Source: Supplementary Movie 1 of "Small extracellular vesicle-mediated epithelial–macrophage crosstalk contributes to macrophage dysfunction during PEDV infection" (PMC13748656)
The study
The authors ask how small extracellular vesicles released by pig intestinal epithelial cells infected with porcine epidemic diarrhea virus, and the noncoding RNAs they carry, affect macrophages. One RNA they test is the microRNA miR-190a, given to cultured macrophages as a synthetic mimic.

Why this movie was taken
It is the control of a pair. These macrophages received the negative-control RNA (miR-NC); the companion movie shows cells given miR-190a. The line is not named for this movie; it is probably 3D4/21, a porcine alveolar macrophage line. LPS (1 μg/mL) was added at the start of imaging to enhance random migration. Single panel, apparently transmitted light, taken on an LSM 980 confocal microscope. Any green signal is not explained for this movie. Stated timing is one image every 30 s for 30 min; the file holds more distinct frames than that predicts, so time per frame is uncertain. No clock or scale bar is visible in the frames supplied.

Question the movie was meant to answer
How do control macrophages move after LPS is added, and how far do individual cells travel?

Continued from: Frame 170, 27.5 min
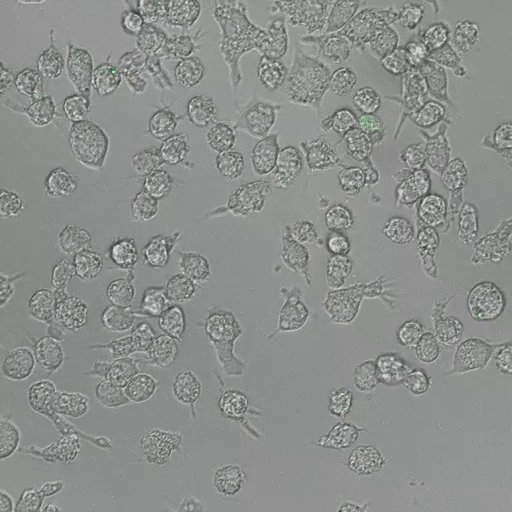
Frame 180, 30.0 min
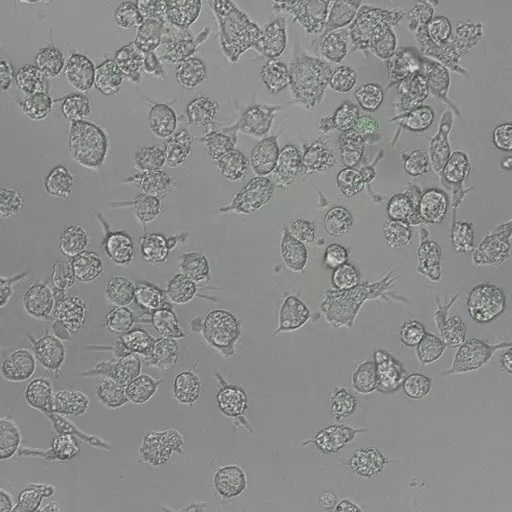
The macrophages end the replay still reshaping more than they travel, with a few short shifts and separations. These are the 14.4- and 14.9-minute events again: the isolated cell recovers its broad extension, mostly in the second half, and the broad right-hand cell condenses away from its upper neighbour by mid-interval.

Below the green-signal cell, a round macrophage becomes angular, briefly shows a bright bulge at its lower end, then relaxes into an upright oval. A pressure-driven bleb or part of the cell lifting off the substrate could explain this; either way it proves reversible. In the central stack, the bright middle cell and the one below gradually move together by up to about half a cell diameter, leaving the upper cell behind. Crawling or traction from the branched cell's sheet could move them.

Over one probable 30-minute recording, control macrophages therefore show active, uncoordinated protrusion and contraction, but short net displacement: the places on cells that could be followed throughout end a median of about a fifth of a cell diameter from their start, and none ends a full diameter away. Cells that changed shape too much to follow are not counted. Without a scale or unstimulated cells, neither distance in micrometres nor LPS's contribution can be measured.

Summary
Macrophages crawl by coupling actin-driven protrusion and adhesion at the front to myosin-driven retraction at the rear. Here both halves run actively but seldom in sequence within one cell, so shape changes far more than position. Labelled 0–15.1 min is the whole transmitted-light recording of 60 frames, and 15.1–30 min is the same recording again with a fluorescence overlay; if frames are 30 seconds apart as stated, real times are about double the labels.

From 0 to 3.8 min, cells mostly pull in tails and sheets, while a few spread. Around 5.5 min contraction and rounding prevail. By 7.6–9.8 min some cells respread or regain a clear axis, so rounding is reversible. Between 9.8 and 14.9 min, long processes collapse abruptly, the branched cell builds a broad sheet, and cells in the right-hand cluster separate and rearrange. The large isolated cell extends lobes, recovers most of that cytoplasm and ends almost where it began. Myosin tension and adhesion release are inferred, not imaged; in other work, macrophages lacking RhoA and RhoB fail to retract their tails (PMC4848558).

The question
Partly answered. Control macrophages move by uncoordinated, stop-start protrusion and retraction, with no common direction. Of 101 places on cells followed from 0.0 to 14.9 min, 79 gave reliable tracks: their median net shift is about a fifth of a cell diameter, 84% end within half a diameter, and none reaches one diameter. Cells that reshape most are under-represented. The clearest steps are the bright cell's shift (9.8–12.1 min) and a left-centre cell's advance (replay, 27.5 min), each somewhat more than half a diameter. Path length can exceed displacement, as when the round cell above the bright cell moves down and returns (9.8 min). The same tracking in the miR-190a companion also gives short net shifts (median about 6 pixels against 5 here), but one field each, with fewer reliable tracks there, cannot show whether the RNA matters. Distances in micrometres need a scale. LPS's effect needs unstimulated cells, all the more if the line is 3D4/21, reported to have little TLR4 or CD14 and no IL1B or TNF response to LPS (PMC12539023).

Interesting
First, the large isolated cell forms stalked lobes and clubs (7.6 min; replayed at 22.7 min), then reabsorbs most of them by 14.9 min. A narrow neck keeps its upper lobe joined to the body while the lobe shrinks. Local adhesions may hold cytoplasm while the cortex contracts. I am confident of recovery but not of the mechanism; membrane and F-actin labels, with a ROCK or myosin inhibitor, would test it.

Second, contraction and respreading occur at different moments in neighbouring cells. Each cell may cycle its own RhoA and Rac activity, rather than following a shared LPS response. Confidence is moderate; imaging activity sensors before and after LPS or vehicle would separate LPS from ordinary cycling.

Third, one cell beside the thick-rimmed macrophage gains a diffuse fluorescent signal. It is near background at first, emerges at about 19.5 min on the labels, rises roughly sixfold to a plateau by about 23.5 min and then holds, while other cells keep a faint, steady average signal. It could report a membrane becoming leaky, uptake of a label, or an autofluorescent cell settling into focus. Confidence in its meaning is low; unlabelled controls, a viability dye and identification of the channel would decide.

